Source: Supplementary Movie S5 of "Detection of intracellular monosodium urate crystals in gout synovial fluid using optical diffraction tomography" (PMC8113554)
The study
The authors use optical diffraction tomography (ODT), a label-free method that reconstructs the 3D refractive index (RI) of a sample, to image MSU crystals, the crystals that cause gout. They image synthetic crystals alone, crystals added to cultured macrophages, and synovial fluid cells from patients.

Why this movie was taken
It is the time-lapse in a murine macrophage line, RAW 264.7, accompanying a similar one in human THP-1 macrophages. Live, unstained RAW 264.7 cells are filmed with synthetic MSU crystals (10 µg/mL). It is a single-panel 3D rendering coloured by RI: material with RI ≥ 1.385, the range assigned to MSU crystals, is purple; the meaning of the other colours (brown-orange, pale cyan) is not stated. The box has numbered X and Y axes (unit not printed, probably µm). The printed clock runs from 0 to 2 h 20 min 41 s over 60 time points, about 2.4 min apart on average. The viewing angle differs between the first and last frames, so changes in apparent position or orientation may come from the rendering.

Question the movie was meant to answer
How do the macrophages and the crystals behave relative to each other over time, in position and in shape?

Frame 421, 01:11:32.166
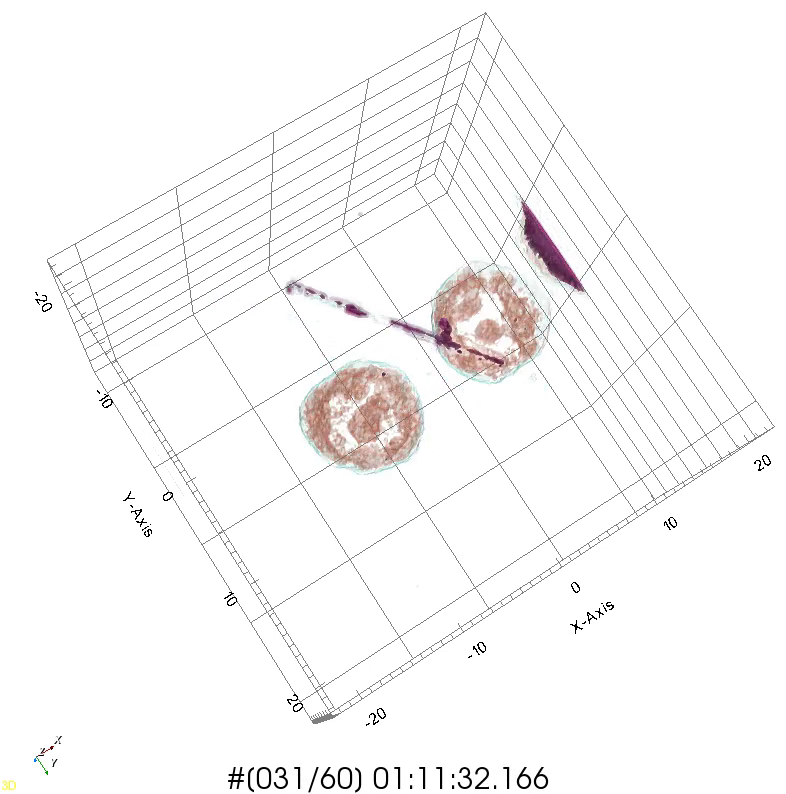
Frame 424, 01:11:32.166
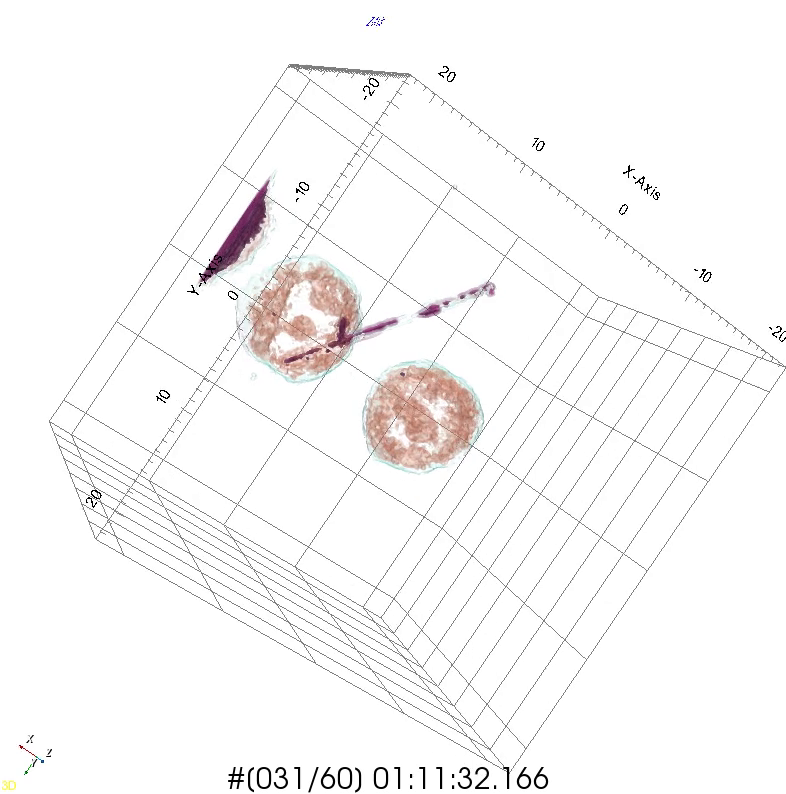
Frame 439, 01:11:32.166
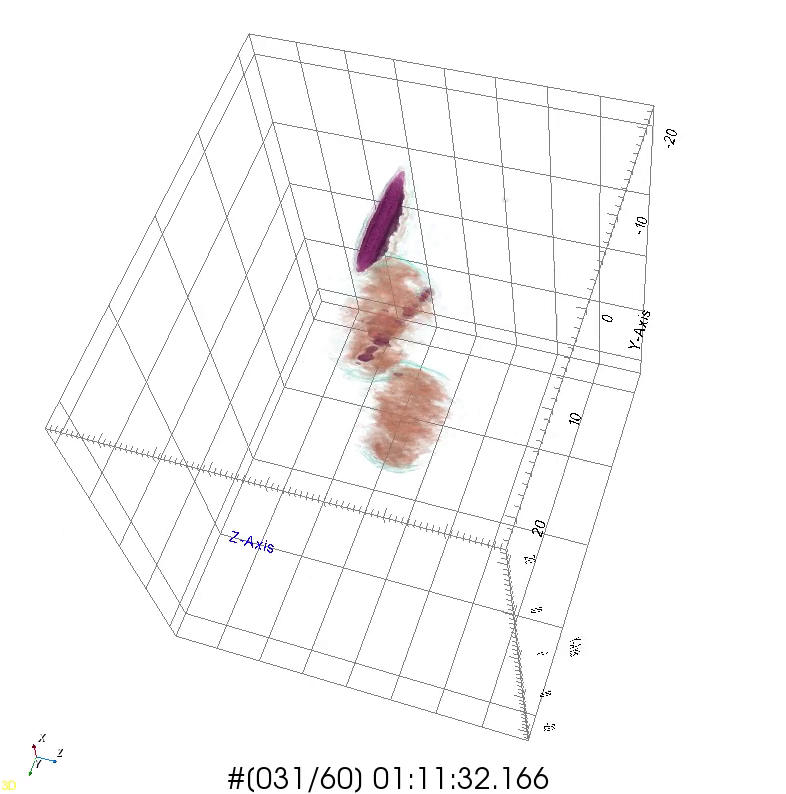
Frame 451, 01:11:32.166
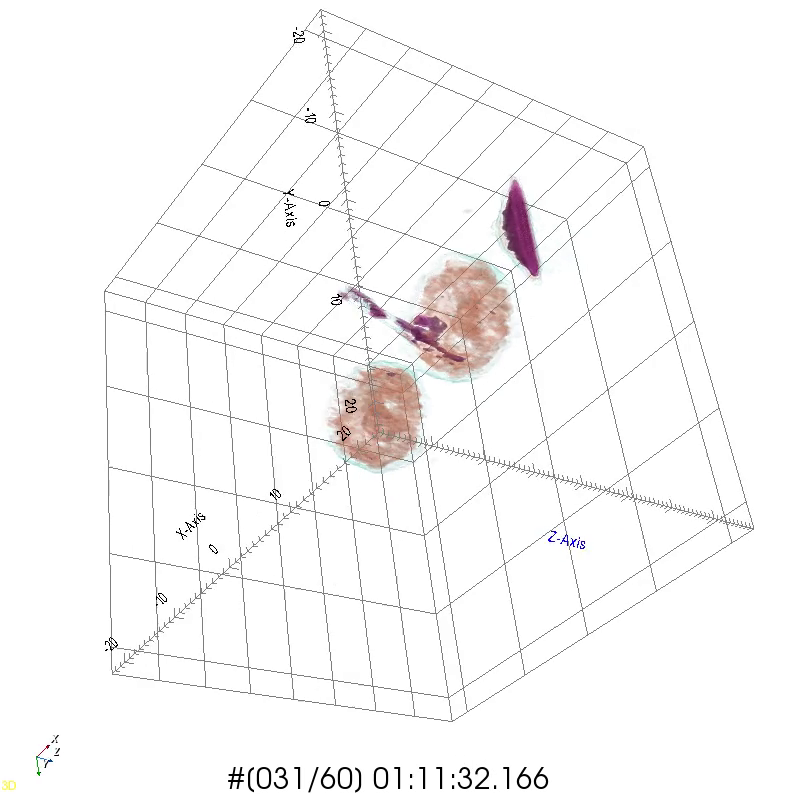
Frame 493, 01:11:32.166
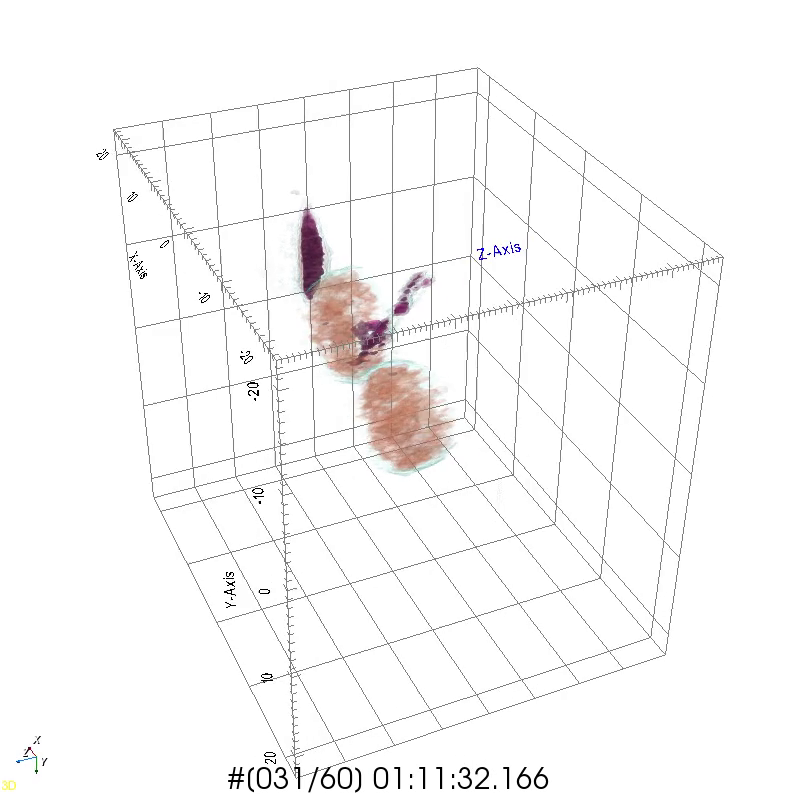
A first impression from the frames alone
The long needle passes lengthwise through or along one macrophage and comes out the far side without visible collapse. Seen: at 1 h 11 min only the inner part overlaps the cell. By 1 h 21 min the plain end projects beyond the opposite margin, and the knobbed end has moved close to the cell. The notes measured about 1.2 axis units per min, followed by a stop. Established knowledge: a closed phagocytic cup would block the leading tip, and over-long targets usually give frustrated phagocytosis. Inference: the crystal runs in a surface groove, an open-ended sleeve or a transcellular channel, and is hauled along its own axis rather than wrapped progressively. Passive sliding remains possible.

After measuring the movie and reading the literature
Crystal needle slides lengthwise across a macrophage
In one macrophage, a stiff urate needle about twice as long as the cell is wide slid tip-first across the cell in about 14 minutes until it stuck out on both sides, then stayed there while the cell kept its outline; whether it ran inside the cell or along a groove under it cannot be told.

What cannot be tested comes first. The movie has no membrane, actin or leak marker, side views exist only at t31 and t60, and no free needle serves as a control. So neither the route (groove, sleeve, breach) nor the motor is shown.

What is seen concerns one needle and one RAW 264.7 macrophage. A rod of about 22 axis units (probably micrometres), about twice the cell's width, rests for five time points with its shaft along the second cell and its tip short of the first. Between t30 and t31 it steps about 7 units. It then slides along its length at about 1 unit per minute: by t35-36 the tip is about 14 units beyond the cell centre and the knob has come in from 21 to 9. An automatic knob finder gives the same path where the knob is bright and fails on two faint frames. The needle then stalls with both ends outside, pivots and backs off slightly. Measured length stays near 22, apart from 25.9 at t35, where the faint tip is probably placed too far. The grid, second cell and edge crystal hardly move during the slide, and the cell keeps a closed outline for over an hour.

Depth is within the cell's coloured range at both times with side views: tip 0.6 and entry clump 1.4 units below the cell centre at t31, inner rod 0.9 below at t60. This argues against a needle lying wholly above or below. But all these points are on the low side, the knob is lower still, and blur is of similar size, so a ventral groove stays nearly as likely as a sleeve.

The far-side exit was not seen in the other two movies opened. The THP-1 movie has one needle entering end-on that stops inside; S4 has one time point. The paper's text, Fig 2, Fig S2 and supplement PDF report penetration and kept morphology, with S5 only as 'similar findings' and no slide or exit.

The end state is known: long silver nanowires 'protruding through' THP-1 cells, fibres leaving macrophages 'in a penetrated state' with inward sliding proposed, and cells surviving with long asbestos. What remains new is the timed lengthwise passage of a urate needle across one living cell. I rate it a new case of frustrated phagocytosis. That cell 1 drives the slide is an inference from its start, direction and arrest. Raw tomograms with membrane and leak dyes, and many needles, would settle it.

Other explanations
1. Ventral groove between cell and dish (0.3, counted inside the cell-driven 0.8). For: low-z side of the shaft; crystals lie at one z face of cells in S4 and Fig S2c. Against: tip and t60 rod within 1 unit of mid-depth.
2. Membrane breach (0.1, inside the 0.8). For: both ends out. Against: outline and internal pattern kept for over an hour; no leak marker, so untested.
3. Passive slide or a push by flow or by cell 2, which lay along the shaft at t22-t30 (0.17). For: no unattached needle was tracked. Against: cell 2 moved only about 1-1.5 units at t30-t31, grid and edge crystal do not share the motion, and the needle stops while spanning cell 1.
4. Rendering or threshold artefact (0.03). For: RI display flickers and ends fade. Against: knob and tip move together at near-constant length, knob confirmed automatically.

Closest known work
NEAREST: PMC3724483 (passages opened): THP-1 with silver nanowires 3-28 um; 14 and 28 um wires seen 'protruding through cells or shared between adjacent cells' and called frustrated phagocytosis. Same: the end state, a rod longer than the cell sticking out. Differs: fixed or still images, other material; no timed passage in the passages read.
PMC12998087 (passages opened): alveolar macrophages with silver nanowires in time-lapse; stalled fibres leave the cell 'in a penetrated state', and it proposes actin-myosin draws a fibre in, sliding along the membrane, mechanism uncertain. Differs: focus on bending; no urate; no 3D view in the passages read.
PMC6549298 (passages opened): live asbestos uptake; fibres over 10 um partly internal by z-view; cells survive. Differs: no axial passage in the passages read.
PMC8113554 (source, passages): tip-first entry and kept morphology; no slide or exit.
PMC5897098, PMC8053999 (search abstracts only): open tubular phagosomes on, and folding of, fungal hyphae.
LEFT AS NEW: a timed lengthwise passage of one urate needle to the far side of one living macrophage.

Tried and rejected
Camera rotation: rejected, the slide after frame 601 is in a fixed view. 
Field drift: rejected for t31-t37 from grid, cell 2 and edge crystal. 
A debris-speck control was tried: the detected patch did not move by more than about 1.2 px, but it may be part of the drawn grid, so it is not counted. 
Automatic cell centroids failed when the needle split the mask (t36); the automatic knob finder failed at t32 and t34. Hand points were kept there. 
The reader's refuting case, shaft wholly above or below the cell: not met at t31 or t60, untestable between. 
Searches for two-sided passage and silicon nanowires gave no relevant hit; weak evidence of absence.

